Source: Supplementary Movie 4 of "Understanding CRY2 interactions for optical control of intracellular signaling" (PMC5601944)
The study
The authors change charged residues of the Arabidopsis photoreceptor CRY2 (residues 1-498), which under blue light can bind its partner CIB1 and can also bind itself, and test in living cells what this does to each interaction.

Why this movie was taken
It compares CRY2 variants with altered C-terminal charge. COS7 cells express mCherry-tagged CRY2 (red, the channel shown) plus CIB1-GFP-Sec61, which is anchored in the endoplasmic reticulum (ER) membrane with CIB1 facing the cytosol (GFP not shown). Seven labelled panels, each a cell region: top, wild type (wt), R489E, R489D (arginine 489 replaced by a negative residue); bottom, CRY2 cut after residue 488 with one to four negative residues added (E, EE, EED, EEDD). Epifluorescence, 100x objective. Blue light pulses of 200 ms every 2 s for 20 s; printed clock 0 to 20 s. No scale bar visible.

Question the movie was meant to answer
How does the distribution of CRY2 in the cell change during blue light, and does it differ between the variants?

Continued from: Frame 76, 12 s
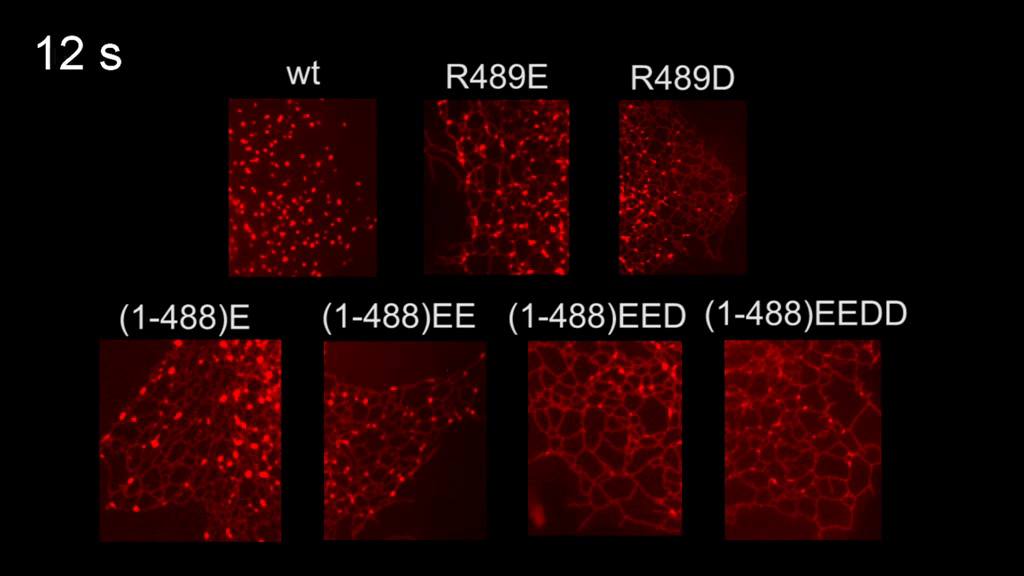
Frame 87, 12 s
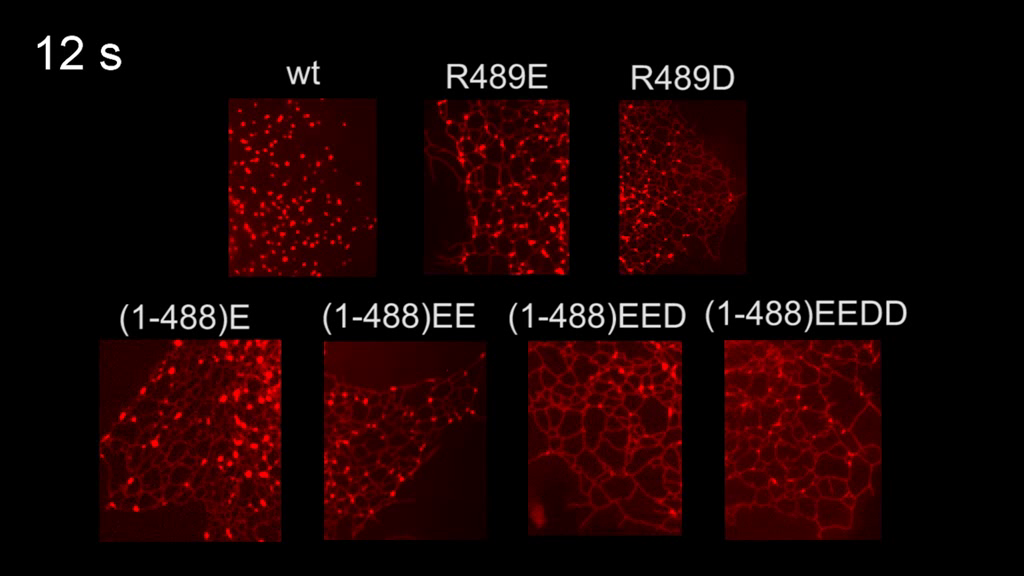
CRY2 has not visibly redistributed in any cell. Puncta, tubules and junctions keep their places while the clock stays at 12 s, so this is probably one held exposure. It cannot show whether R489E's stretched spot is dividing, spreading or simply riding on a moving tubule.

The held view does help with the dots in (1-488)EE. Several sit along the sparse ER at the thin cell edge, including one near the tip of the projection, and are much brighter than the mCherry-lined tubules beside them. Crowded or overlapping ER is a poor explanation there, so they are more probably CRY2 oligomers holding clustered CIB1 anchors, although a small junction or membrane swelling remains possible. (1-488)EEDD, by contrast, has many sparse three-way junctions only slightly brighter than their tubules, as expected if most of its CRY2 is bound to CIB1 without forming large oligomers.

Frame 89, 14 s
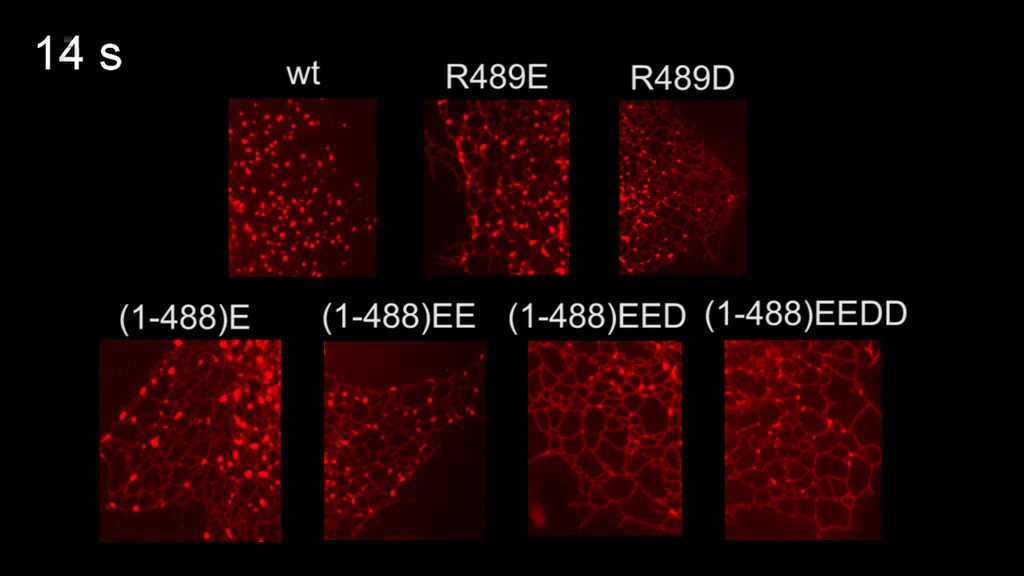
CRY2 is now mostly being carried and reshaped on the ER rather than newly recruited. In R489D, a short streak of mCherry near the thin periphery has become one compact, brighter spot. An oligomer sliding along its tubule during the exposure, or two small clusters joining, could produce this. R489E's spots also shift, and its marginal tubules line up into a more continuous strand, so ER movement probably still repositions these assemblies.

In (1-488)EEDD, the brightest nodes gain roughly a quarter in brightness over the neighbouring cytosol, while the tubules between them gain only about a tenth and stay lined. That difference favours small CRY2 oligomers growing at nodes over a uniform gain in sharpness, although the adjoining tubules are not visibly drained. (1-488)EED's dense-ER nodes look slightly brighter, but its network is slightly sharper too, so growth there is not established.

Wild-type puncta move only slightly, and (1-488)E and (1-488)EE still pair puncta with lined tubules, extending the mixed state by another pulse.

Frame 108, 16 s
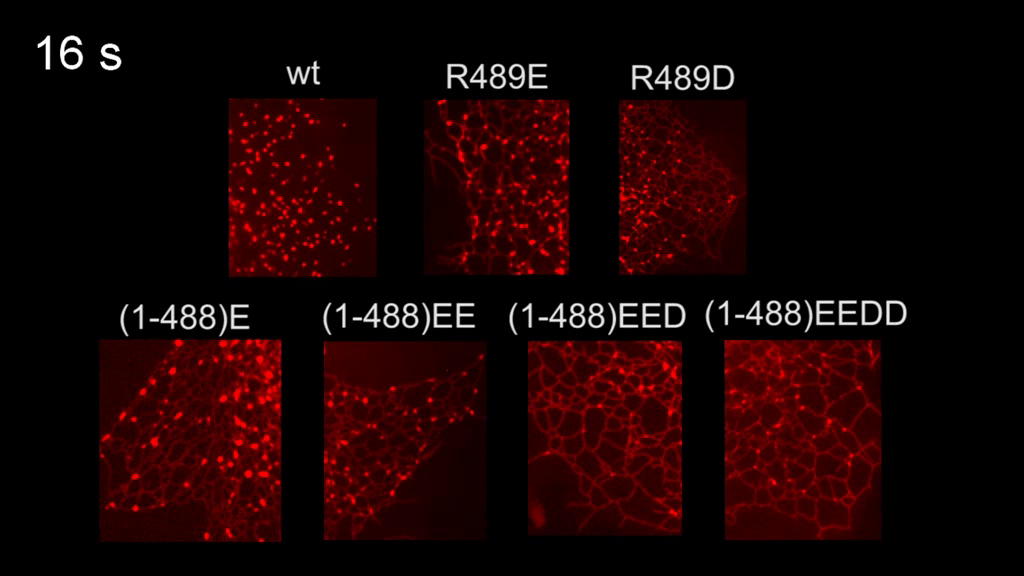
CRY2 has reached a near-steady arrangement in most cells, with the ER still shifting slightly beneath it. In R489E the strand of marginal tubules seen at 14 s remains, with bright spots strung along it, so that alignment has lasted at least one more pulse and still carries a continuous, uneven pool of CRY2.

(1-488)EEDD is the most useful test. Its small nodes shift with the network and do not grow further in this step, but they keep most of the brightness gained at 14 s, and the tubules between them stay lined with mCherry. Clustering there is thus slow and stepwise rather than absent, and most CRY2 is still spread along the membrane. (1-488)EED likewise keeps its tubules and dense-ER nodes.

Wild-type puncta hold their places, while (1-488)E and (1-488)EE retain both puncta and lined tubules. Because further pulses add little to the clustering in these two, a lasting difference in self-association looks more likely than a short delay alone, at least over these seconds, though a slow drift towards more clustering remains possible.

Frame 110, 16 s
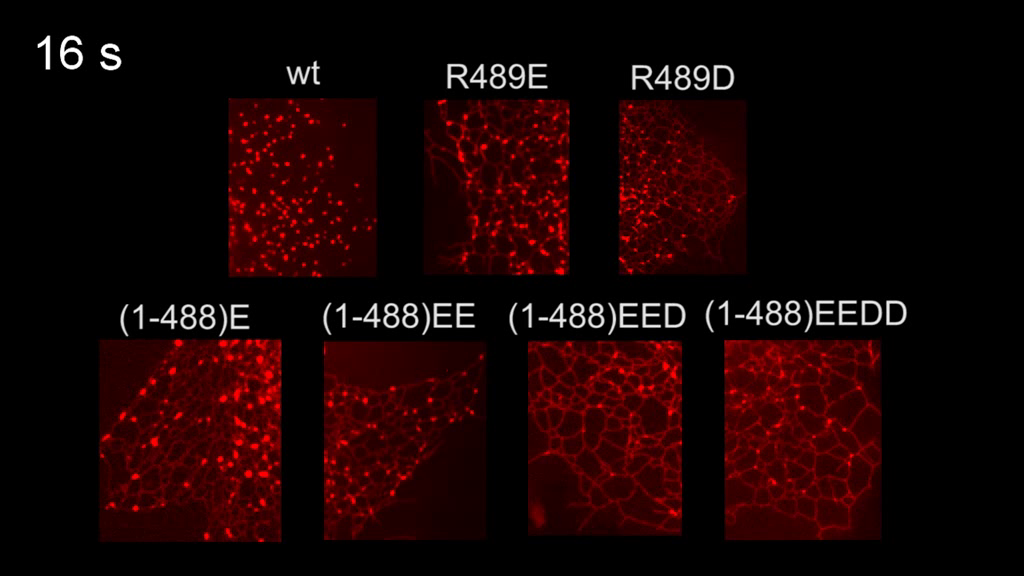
CRY2 has not visibly redistributed in any cell. Puncta, tubules and junctions keep their places while the clock stays at 16 s, so this is probably one held exposure and adds no evidence about how stable the near-steady arrangement is.

The slightly crisper view confirms that R489E's marginal spots are joined by mCherry-lined tubules. CRY2 is unevenly concentrated along a continuous ER there, as expected if oligomers share the membrane with mobile CRY2-CIB1 complexes.

Wild type contrasts with this: its puncta stand apart on a faint haze that is stronger where puncta are dense and fades towards the puncta-free side, with no clear tubules between them. That haze could be a little CRY2 left in the cytosol, perhaps because clustered CIB1 sites are occupied, but blur from the puncta themselves or from clusters deeper in the cell could look the same.

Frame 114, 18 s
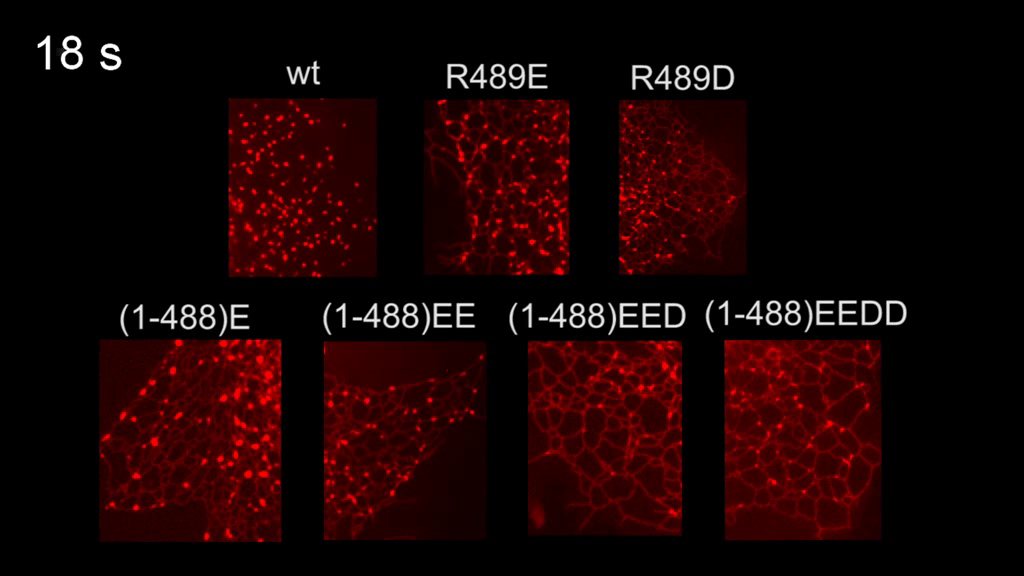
CRY2 stays near its steady arrangement while the ER beneath it keeps remodelling, most visibly in (1-488)EEDD. There, tubules in the sparse periphery bend and reshape their meshes, and a bright spot now sits at a junction that was only evenly lined at 16 s, while a bright streak near the cell's outer edge has mostly faded. The network changes about as much as it earlier did over two steps and the background brightens slightly, so a small focus change or a longer interval may contribute. A small CRY2 oligomer could have slid to that junction, or tubules may have come to overlap or into focus there. Bright nodes overall hold slightly more of the mCherry than at 16 s, so slow clustering may be continuing alongside redistribution, while lined tubules show that a mobile CRY2-CIB1 pool persists.

(1-488)EED's tubules shift slightly, with its dense-ER nodes neither growing nor draining their neighbours. Wild-type puncta stay in place and still show no connecting network. R489E, R489D, (1-488)E and (1-488)EE keep both spots and lined tubules, so another pulse has not moved them clearly towards the wild-type state.

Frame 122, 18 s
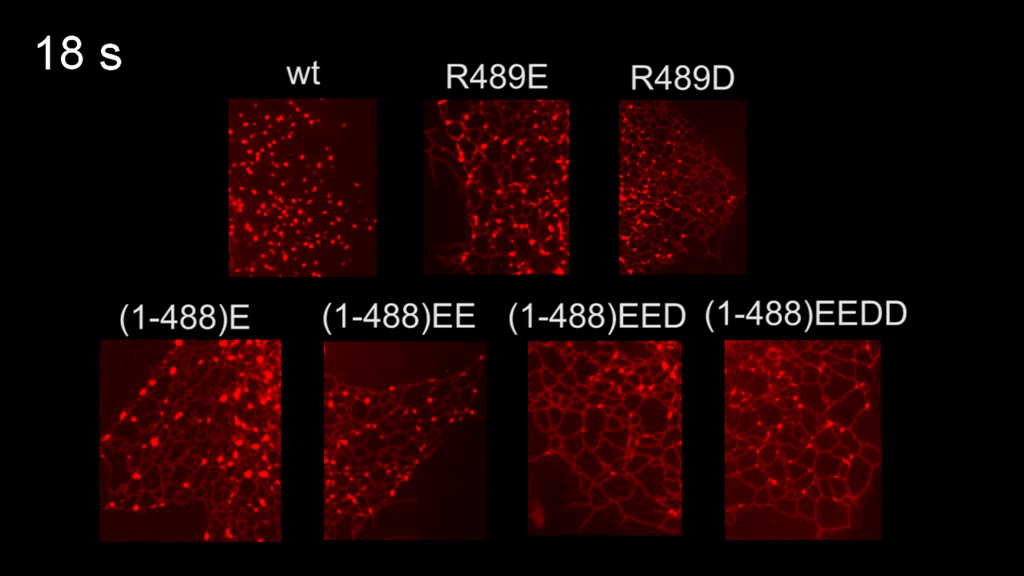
CRY2 has not visibly redistributed in any cell. Puncta, tubules and junctions keep their places while the clock stays at 18 s, so this is probably one held exposure. It cannot show whether the bright spot at the (1-488)EEDD junction is a stable oligomer, a passing one or overlapping ER.

The held view does bear on how completely wild-type CRY2 has left the cytosol. The faint haze between its puncta is strongest where puncta are dense and fades into the puncta-free part, so it is not just camera background. Above that darker level it keeps roughly two-fifths of the signal the cytosol had before light, if the display scale is constant. Some of this may be unbound CRY2, but blur from bright puncta and out-of-focus clusters must add to it. In (1-488)EE a similar haze beyond the ER edge was already about as bright before light and fell little when the cell's meshes darkened, so out-of-focus light from a neighbouring cell is likely there. The puncta are where wild-type CRY2 concentrates, but the size of any soluble remainder is unresolved.

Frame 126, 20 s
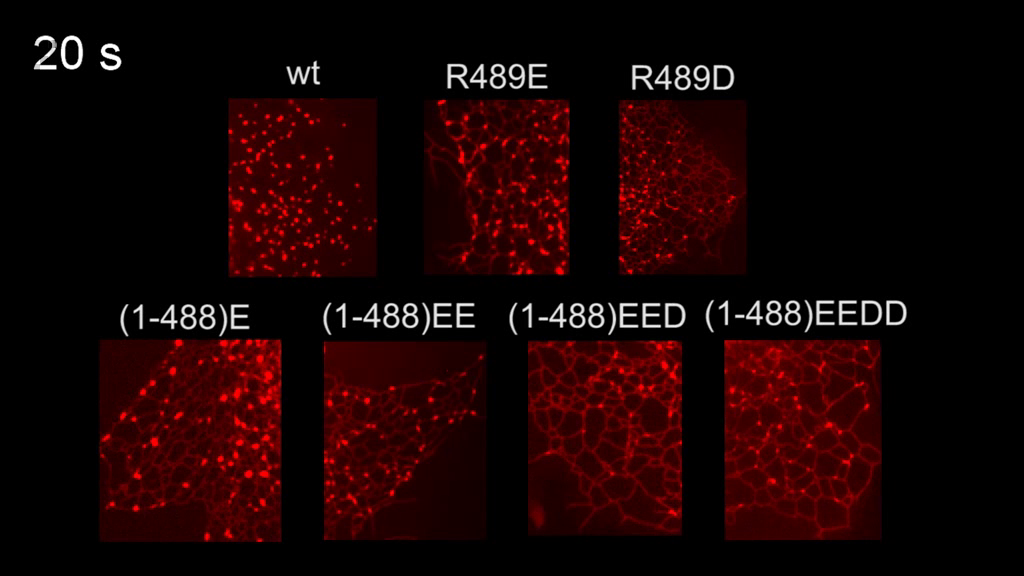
CRY2 ends the light sequence in the same near-steady arrangement, with only the ER beneath it still shifting. In (1-488)EEDD, the bright spot that appeared at a peripheral junction at 18 s is still there while nearby tubules bend slightly. A briefly passing cluster is therefore less likely, leaving a small anchored oligomer or overlapping tubules. The adjoining tubules keep their mCherry, so any such oligomer has not drained the mobile CRY2-CIB1 pool, although bright nodes in this cell now hold nearly three times the share of mCherry they held at 4 s. (1-488)EED keeps its lined tubules and dense-ER nodes, which have gained only slightly.

Wild-type CRY2 remains in separate puncta. R489E, R489D, (1-488)E and (1-488)EE still combine spots with a connected network. Over 20 s, CIB1 capture thus survives every change, while clustering is less complete in every variant than in wild type and least relative to the tubules with three or four added residues. Negative charge is one explanation, but one cell region per variant, with expression unmeasured here, cannot establish a strict ranking, and the slower or later behaviour of the mixed states remains untested.

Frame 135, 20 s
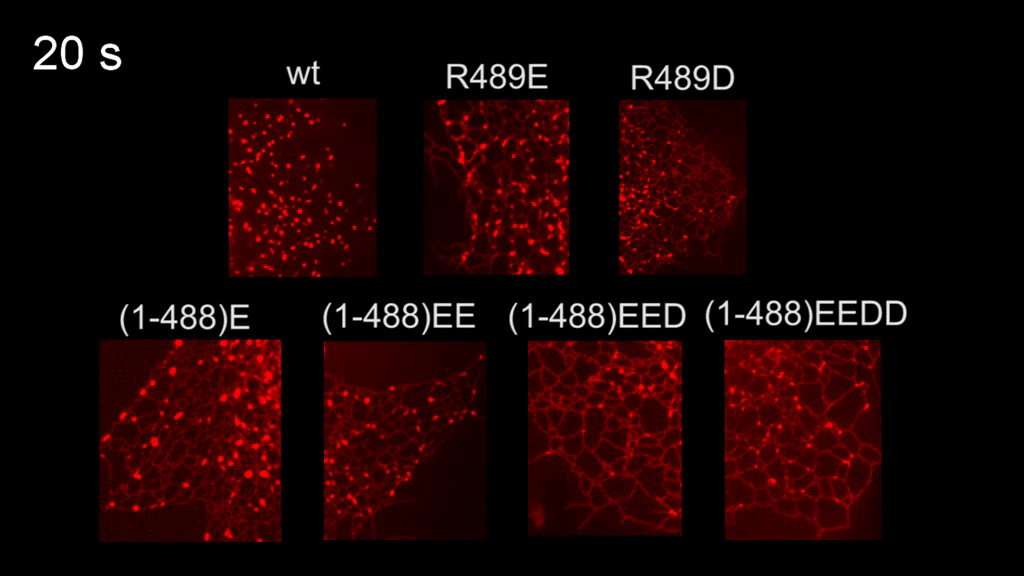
CRY2 has not visibly redistributed in any cell. Puncta, tubules and junctions keep their places while the clock stays at 20 s, so this is probably the last exposure held on screen. It cannot show whether CRY2 would release from CIB1 or whether clusters would dissolve in the dark.

The held end state does allow a fair reading of the mutations. R489E and (1-488)E both carry glutamate at position 489, the first keeping the rest of the tail and the second losing it, yet both still pair bright CRY2 puncta with mCherry-lined tubules. The charge at 489 could explain this shared state. (1-488)EED and EEDD have the same truncation as (1-488)E but hold only about half as large a share of their mCherry in bright spots, so truncation alone cannot explain their weaker self-association. Among the truncated forms each added residue also lengthens the tail and no neutral additions are shown here, so charge and length are not separated; R489E and R489D keep the full length and still cluster less completely than wild type, which favours charge.

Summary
CRY2 starts soluble in the cytosol, and CIB1-Sec61 waits on the ER. At 0 s mCherry is mostly diffuse. By 2 s it lines ER tubules, as a fine network even in wild type, as expected if photoactivated CRY2 diffuses to CIB1 and binds. Self-association can then crosslink these complexes, which slide in the membrane and gather into clusters; ER membrane proteins in COS7 cells diffuse at about 1 square micron per second (PMC10432226), fast enough for this. In wild type clustering is nearly complete by 4 s: about 100 separate puncta replace the network and then barely change. A second wild-type cell, in Supplementary Movie 5, does the same between 2 and 4 s. (1-488)E clusters strongly between 6 and 8 s but keeps lined tubules, which fade only slightly by 20 s. R489E, R489D and (1-488)EE also combine spots with a network. (1-488)EED and EEDD stay mostly tubular.

EEDD is not static: from 4 to 20 s the share of its mCherry in bright spots nearly triples, mainly in the steps to 8, 14 and 18 s, without its tubules becoming sharper. EED gains much less. Self-association in EEDD is therefore slow or weak rather than absent. The ER remodels slightly throughout.

In R489D and (1-488)E at 8 s, R489E at 12 s and, more mildly, EEDD at 18 s, the whole network and background change more than in neighbouring steps. Refocusing or a longer interval probably contributed, so sudden changes there should not be timed exactly.

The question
Blue light moves CRY2 from the cytosol to the ER and, in wild type, rapidly on into puncta; compare 0 s with 2 and 4 s. The variants differ mainly in clustering: almost complete in wild type, partial in R489E, R489D, (1-488)E and (1-488)EE, and least in EED and EEDD (10, 16 and 20 s). The order does not follow charge number strictly: EE's spots stand out more from its tubules than E's, and EEDD's more than EED's. The movie answers both parts clearly for these cells. It only partly supports negative charge as the cause, since there is one region per variant, expression is unmeasured, tail length changes in the (1-488) series and neutral additions are missing. R489E and R489D keep the full length, which favours charge. Dark reversal is not tested.

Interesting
1. Anchoring to the ER seems to promote clustering. In the paper's movies without CIB1, wild type (Movie 2) and R489E and R489D (Movie 3) form no clear clusters over 500 s, although E490R and E490H cluster strongly; here all three cluster within seconds. Other work also found little clustering of mCherry-CRY2 on its own (PMC5482817). Concentration on the membrane or crosslinking through CIB1 could explain this. Pulse interval and magnification differ between movies. Matched cells with graded CIB1-Sec61 levels would test it.

2. Wild-type puncta hardly move or merge after 4 s: about three quarters can be followed to 20 s, most shifting by less than their own width. They may be too crosslinked to diffuse, pinned at ER junctions, or on ER that has itself been altered. The stability is clear, the cause is not. An independent luminal ER marker, with photobleaching of CRY2 and CIB1, would separate these and show whether tubules persist between puncta.

3. (1-488)E lags and then clusters sharply between 6 and 8 s. This could mean cooperative nucleation above a threshold of active CRY2, but the ER and background also change abnormally in that step, so a gap in the recording could make steady growth look sudden. Confidence is low from one cell; faster, uninterrupted imaging across measured expression levels and light doses would test it.

